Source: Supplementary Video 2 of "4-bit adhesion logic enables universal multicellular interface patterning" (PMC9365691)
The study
The authors seed colonies of E. coli MG1655 on soft agar, where the cells grow, divide and swarm outwards. The strains display synthetic adhesins on their surface: nanobodies (Nb2, Nb3) or their matching antigens (Ag2, Ag3). Nb2 binds Ag2 and Nb3 binds Ag3, with no cross-binding. They test how the choice of adhesins and seeding positions affects what happens where colonies meet.

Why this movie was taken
It is the time-lapse of an experiment with many colonies seeded in a designed, regular layout, using these four adhesins; some spots may be mixtures of two strains. Single panel, greyscale, macroscopic camera view with LED ring-light illumination; there is no fluorescent marker, and strains cannot be told apart by colour. The round bright spots are the seeding sites. The six large radial stripes are reflections of the imaging setup on the agar, not biology. Printed clock 00:00 to 05:45 (h:m), about 5 min per frame; it is not stated how long after seeding the clock starts. Scale bar 9 mm.

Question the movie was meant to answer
What, if anything, changes at and between the seeded colonies over time, where and when, and does it differ across the plate?

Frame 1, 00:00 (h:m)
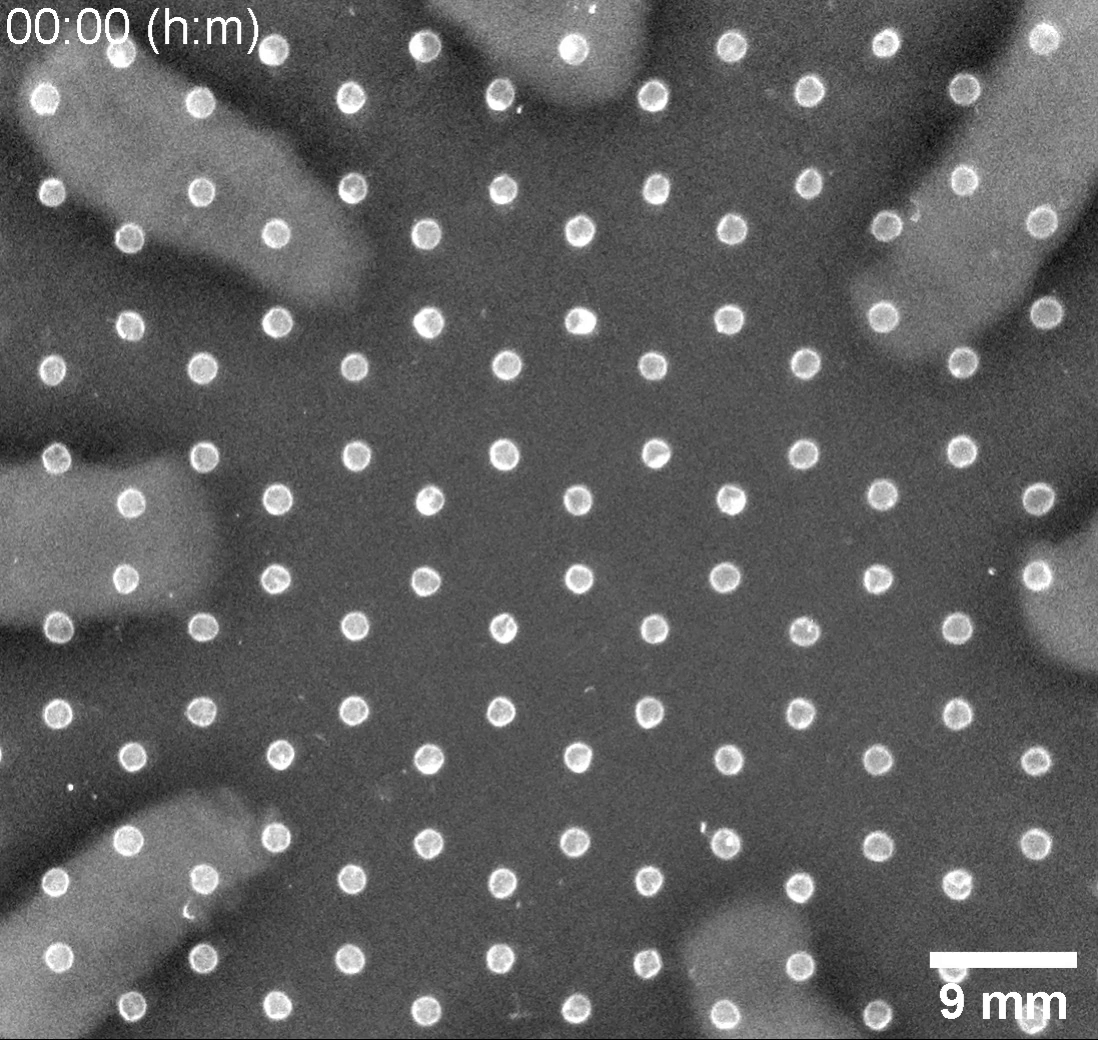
Each spot is a founding population of E. coli MG1655, placed on soft, wet agar that lets cells grow, divide and spread. In swarming E. coli generally, flagella-driven cells move in a thin fluid film, and growth on nutrients keeps the front advancing, so neighbouring colonies eventually meet. These strains also display nanobodies or antigens on their outer surface. Where Nb2 cells meet Ag2 cells, or Nb3 meets Ag3, the surfaces can bind and crosslink cells; mismatched pairs have no such bond. The experiment asks whether that molecular choice, combined with seeding geometry, changes how the populations behave where they meet. With no fluorescent label, contrast here should mainly follow how strongly dense cell layers scatter light, so strain identity has to be inferred.

At clock zero the populations are still separate. The colonies sit at the corners of a honeycomb, each about 2 mm across and roughly 5 mm from its nearest neighbours, with no visible swarm film or contact between them. Most have a brighter rim, probably cells concentrated at the edge as the drop dried, or early edge growth. A few hold unusually bright patches, perhaps uneven deposits or residual liquid. A sparse film of cells could already lie outside the spots, too thin to detect.

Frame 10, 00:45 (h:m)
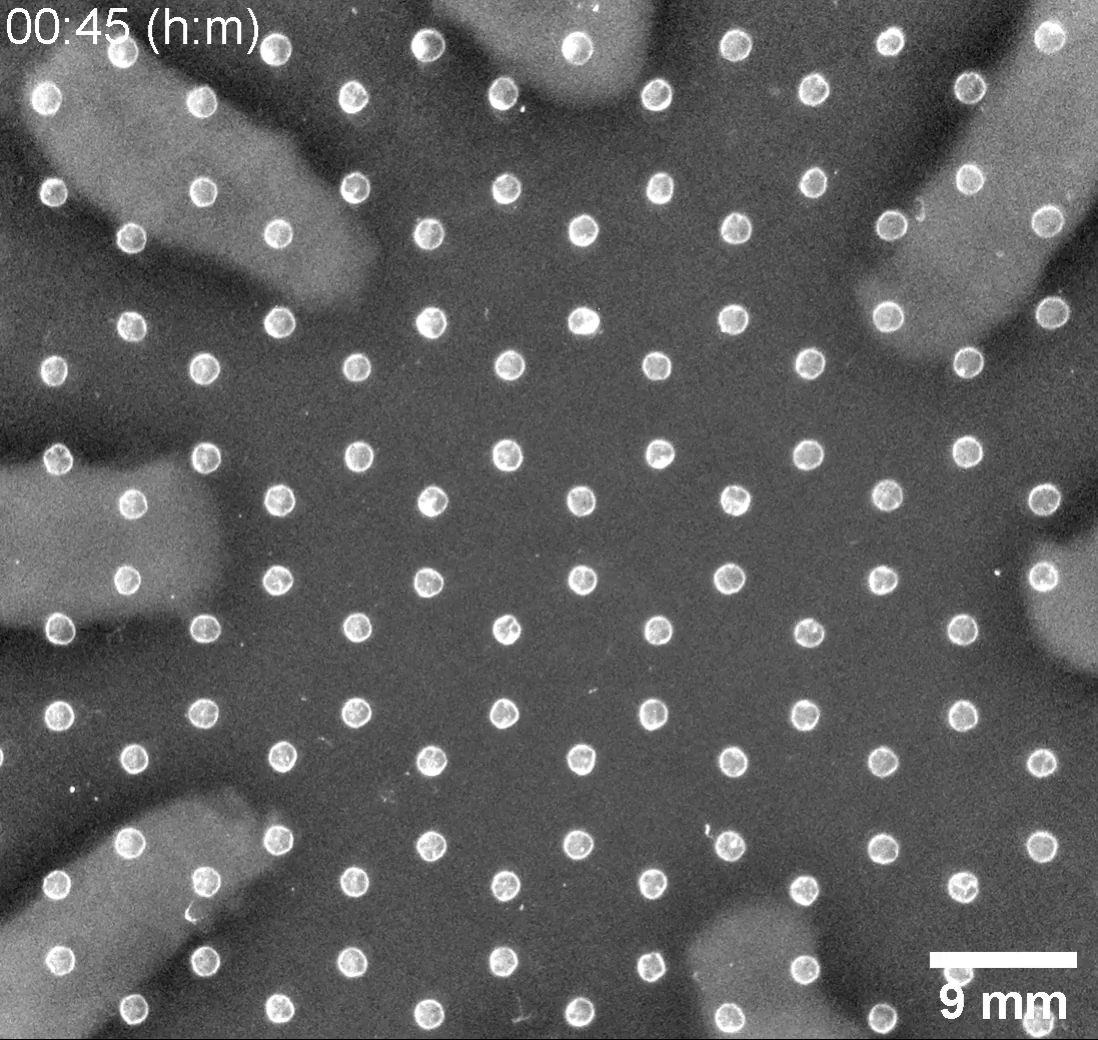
The colonies are still in a pre-swarming phase: cells stay inside their founding spots, and over 45 minutes no front has moved into the agar between them. Each spot remains about 2 mm wide with some 5 mm of open agar to its neighbours, so Nb and Ag strains in different spots have not visibly met and adhesion between colonies cannot yet be tested.

Within many spots the change is subtle and gradual: the rim becomes crisper and the interior more mottled, with fine bright lines or patches. Probably residual liquid is soaking into the agar while cells settle into uneven layers, with some early growth adding to the rim. Clumping in spots seeded with a matching Nb/Ag mixture could also give a patchy interior, but the texture appears across the plate and does not identify such spots. In other swarming bacteria, a lag like this precedes spreading while cells multiply and build up a wet surface film; that is probably happening here, unseen.

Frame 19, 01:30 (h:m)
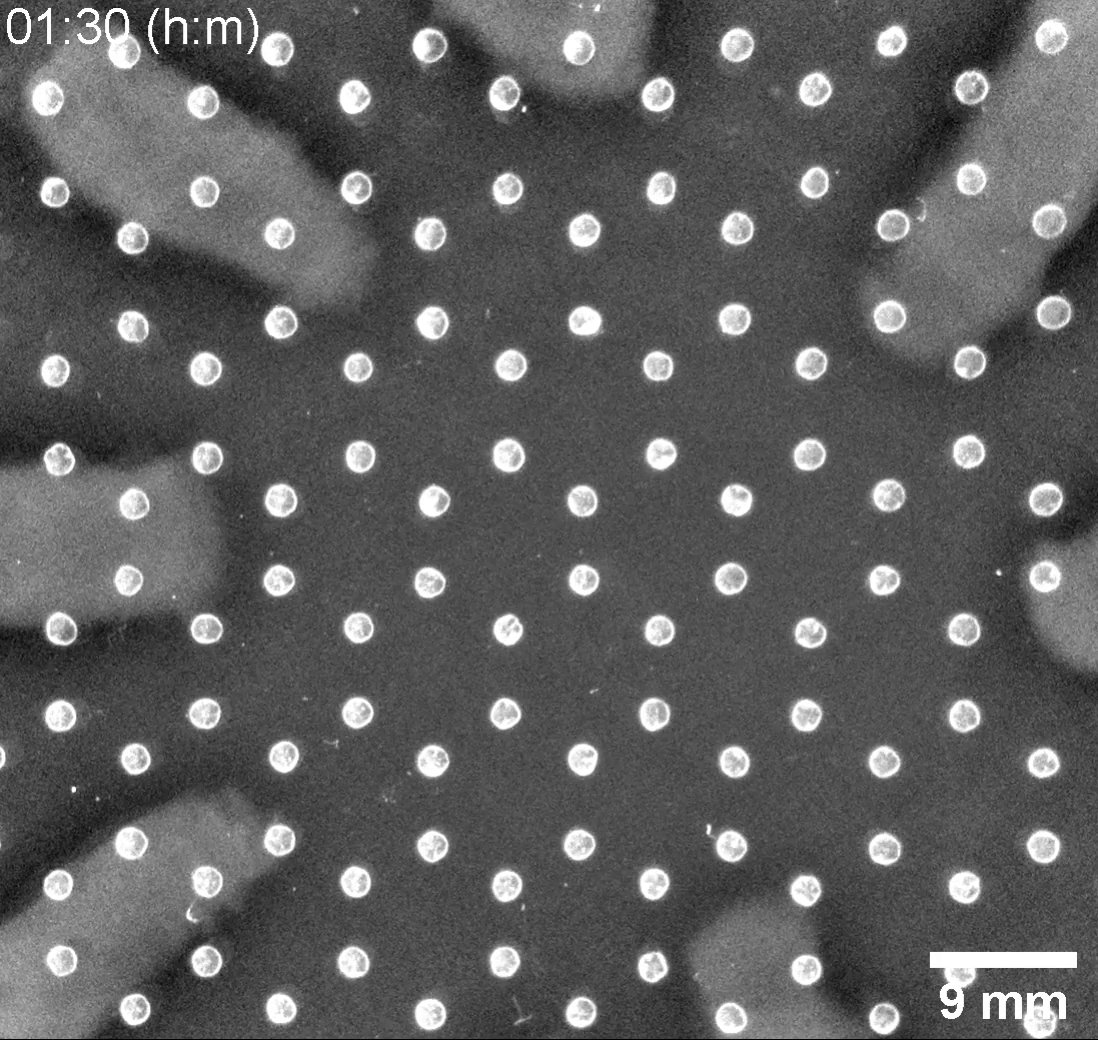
The founding populations are now thickening in place: cells divide within each spot and the layer scatters more light. Interiors that looked grey and mottled inside a bright rim brighten gradually across the plate, with no sudden step, so many spots now look more evenly filled. In rich medium near 37 °C, E. coli can double in about 20 to 30 minutes, so one or two doublings here are plausible, though brightness does not count cells. Continued brightening favours growth over the settling and soaking-in I stressed earlier, but does not exclude them.

Many spots keep their own bright patches and creases, suggesting that the dense layer is not being strongly remixed. A very faint glow borders some spots by 01:30, possibly cells or fluid starting to leak outward, but it is too weak to call a swarm front, and scattered glare from brighter spots could mimic it. The agar between colonies shows no boundary, so inter-colony adhesion remains untested.

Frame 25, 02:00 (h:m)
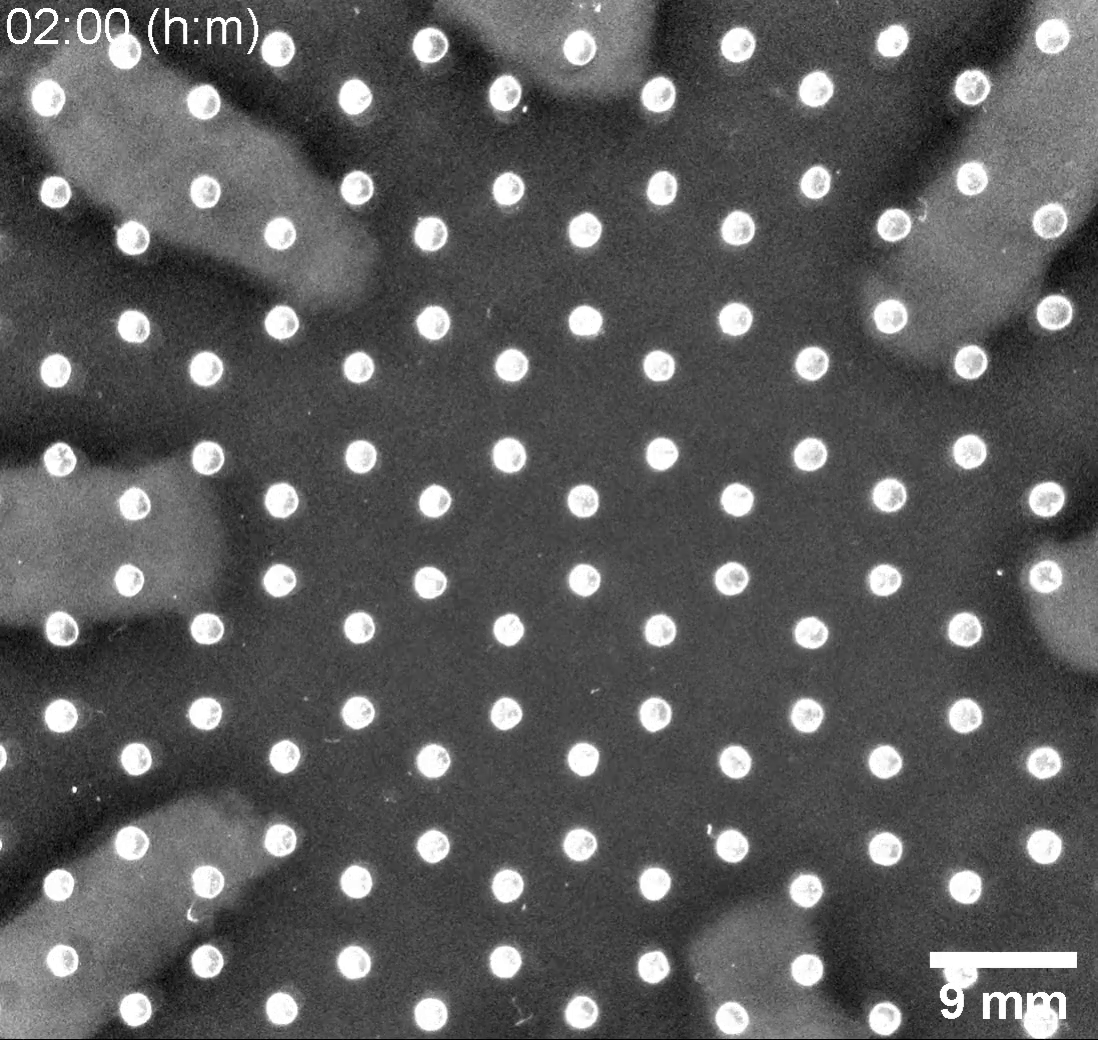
Growth continues to thicken the founding populations, and some may be starting to release a thin film of cells or fluid. Over these 30 minutes, the spots brighten steadily until many are close to uniformly white, as expected if dividing cells pile into a denser, more strongly scattering layer. Further growth will be hard to read from brightness because these spots are nearly saturated. Several colonies toward the upper right still show a grey, mottled interior, so they may lag slightly, through a smaller inoculum, slower growth or uneven lighting; strain identity cannot be read from this.

The faint glow noted earlier is now clearer beside some colonies, especially toward the left and upper parts of the plate, where it forms a narrow, often lopsided skirt. Lopsidedness fits seepage or an early swarm film better than simple glare, though glare remains possible. The dense spots have barely widened and the skirts do not meet, so Nb–Ag binding between colonies still cannot be assessed.

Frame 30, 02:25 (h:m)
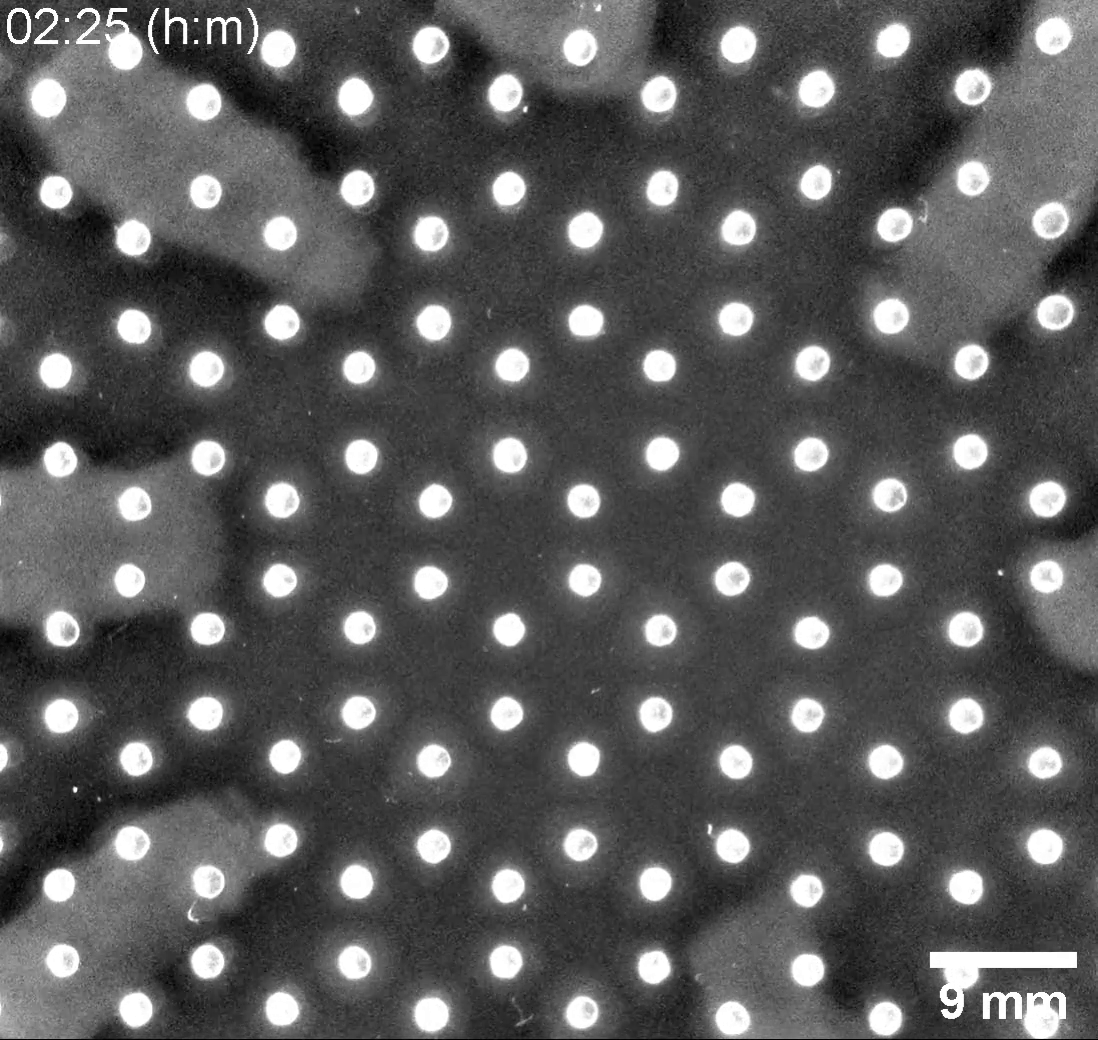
Many colonies now seem to be passing from growth in place to spreading, with a thin layer of cells starting to leave the dense founding spots. The change is gradual: soft halos strengthen over roughly the last 15 minutes and now surround many colonies through the centre and lower part of the plate, the widest reaching about 1 mm beyond the spot. Brighter spots also throw more glare, but halo width differs between similarly bright colonies, which favours a real film. Probably dividing cells have become dense and wet enough for flagella-driven movement in a shared fluid layer, while the spot itself barely widens.

These halos are rounder than the lopsided skirts noted earlier, which were perhaps mainly seepage. Uneven timing could reflect inoculum, local moisture or strain. The interiors have whitened further, although several upper-right colonies remain mottled. Halos of neighbours do not visibly meet, so Nb–Ag binding between colonies is still untested.

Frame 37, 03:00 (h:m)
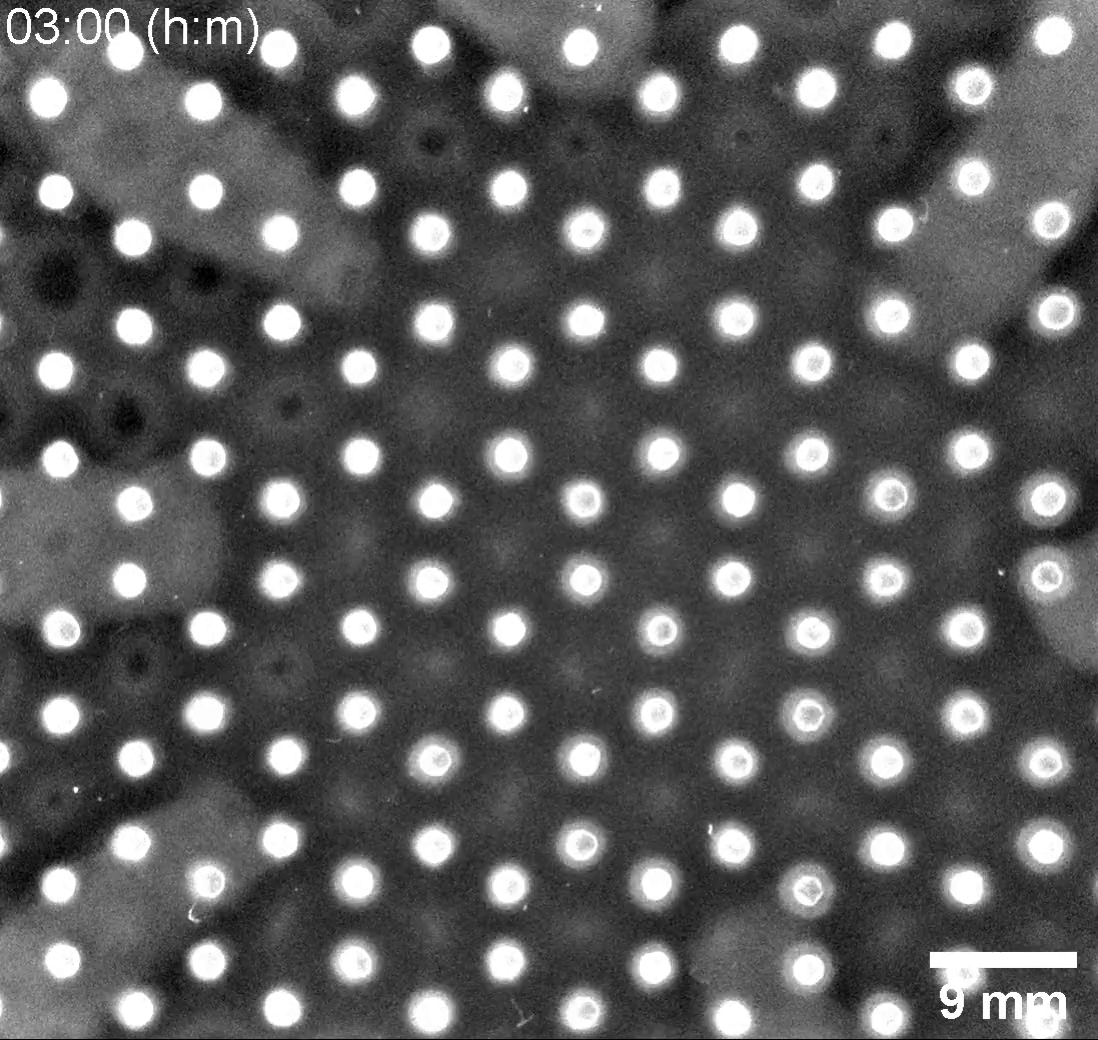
The populations now send out a first travelling band of motile cells: thin fronts leave the spots, meet their neighbours' fronts, and sweep across the agar within the honeycomb cells. Neighbouring fronts meet by about 02:40, leaving dark uncolonised islands some 4 to 5 mm wide; part of that darkness is a plate-wide dimming that also affects the reflections. The islands shrink to points over roughly 20 minutes, so the front advances at about 0.1 to 0.15 mm/min, too fast for division alone and consistent with flagella-driven spreading.

Behind the bright crest the agar darkens again, while the points where islands closed become bright patches. Most of the visible cells therefore seem to move on and converge, rather than stay behind as an even film. In other work, E. coli bands follow nutrient gradients that the cells create by consumption (PMC8536744); that is probably the drive here, but no gradient is reported by the frames. Closure is earlier toward the centre and lower right, while small islands persist at the left and top, perhaps reflecting moisture or inoculum.

A slower, denser collar now surrounds many spots, and several lower-right interiors have dimmed inside a bright ring, probably as cells move outward. Colonies are finally in contact, so Nb–Ag binding is possible, but no sharp boundary distinguishes any pair yet.

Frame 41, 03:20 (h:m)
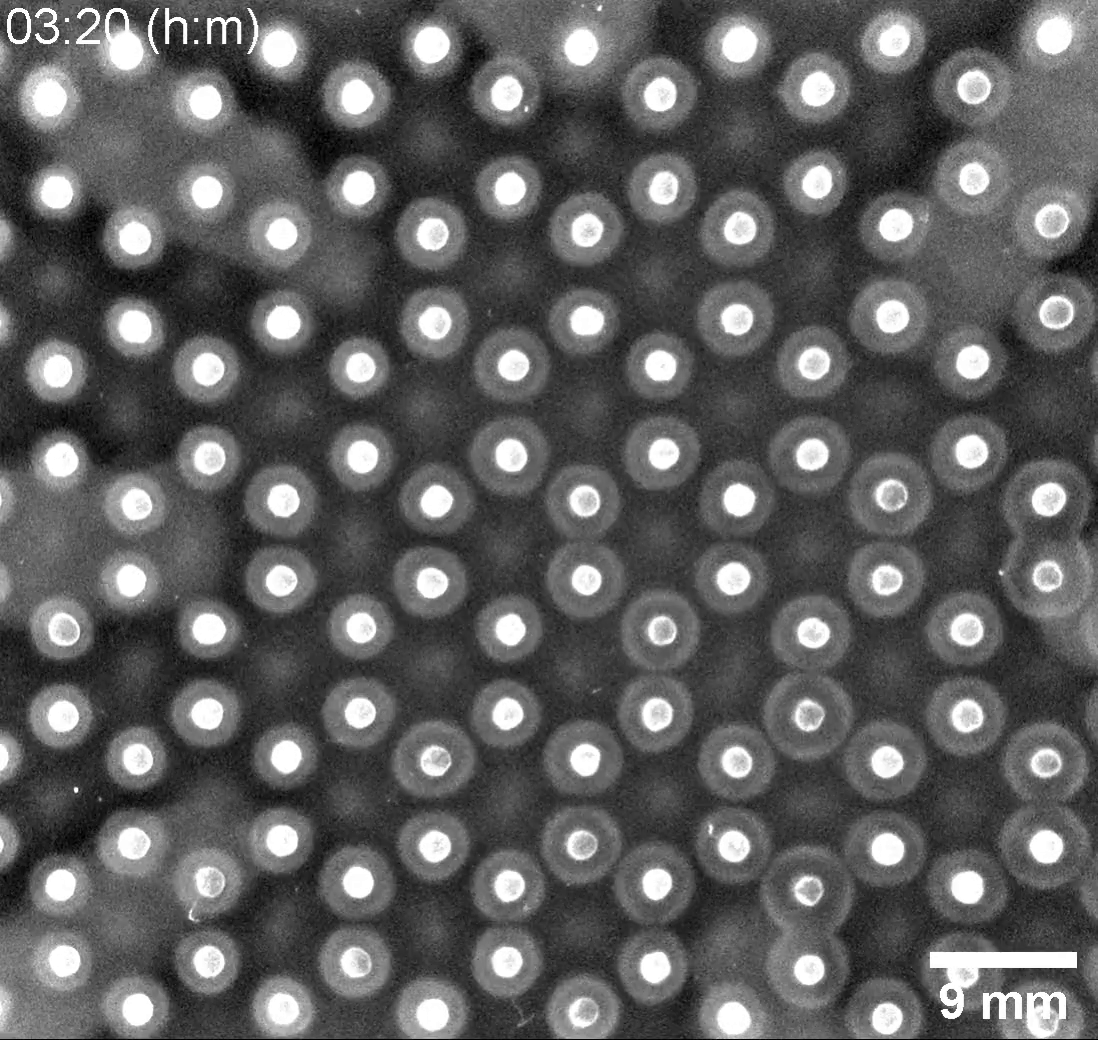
The populations have entered a second, denser phase of swarming: each founding spot feeds an expanding disc with a sharp edge, behind the faster, fainter band that has already swept the plate. The collars noted at 03:00 grow over these 20 minutes into discs up to about 5 mm across, their edges advancing roughly 0.03 to 0.05 mm/min, probably as flagella-driven cells stream out and keep dividing. The spots shrink slightly and show more interior texture, consistent with cells being exported. Several of the widest discs surround hollowed spots, though some bright spots also have wide discs. Spreading remains ahead on the right, especially the lower right, and behind at the upper left, suggesting a plate-wide gradient, perhaps in moisture or warmth, more than strain differences.

Two waves from one colony need not mean two kinds of fluid. This study's supplement attributes repeated waves in such colonies to cells specialising on different nutrients and setting off at different times, which would fit here, though nutrients are not imaged. The first band's cells still show as soft bright patches at the honeycomb centres, with darker agar between them and the discs.

Dense fronts only now touch in the nearest, most advanced pairs. One pair at the right edge has a figure-eight outline, but no distinctive boundary yet reveals Nb–Ag binding.

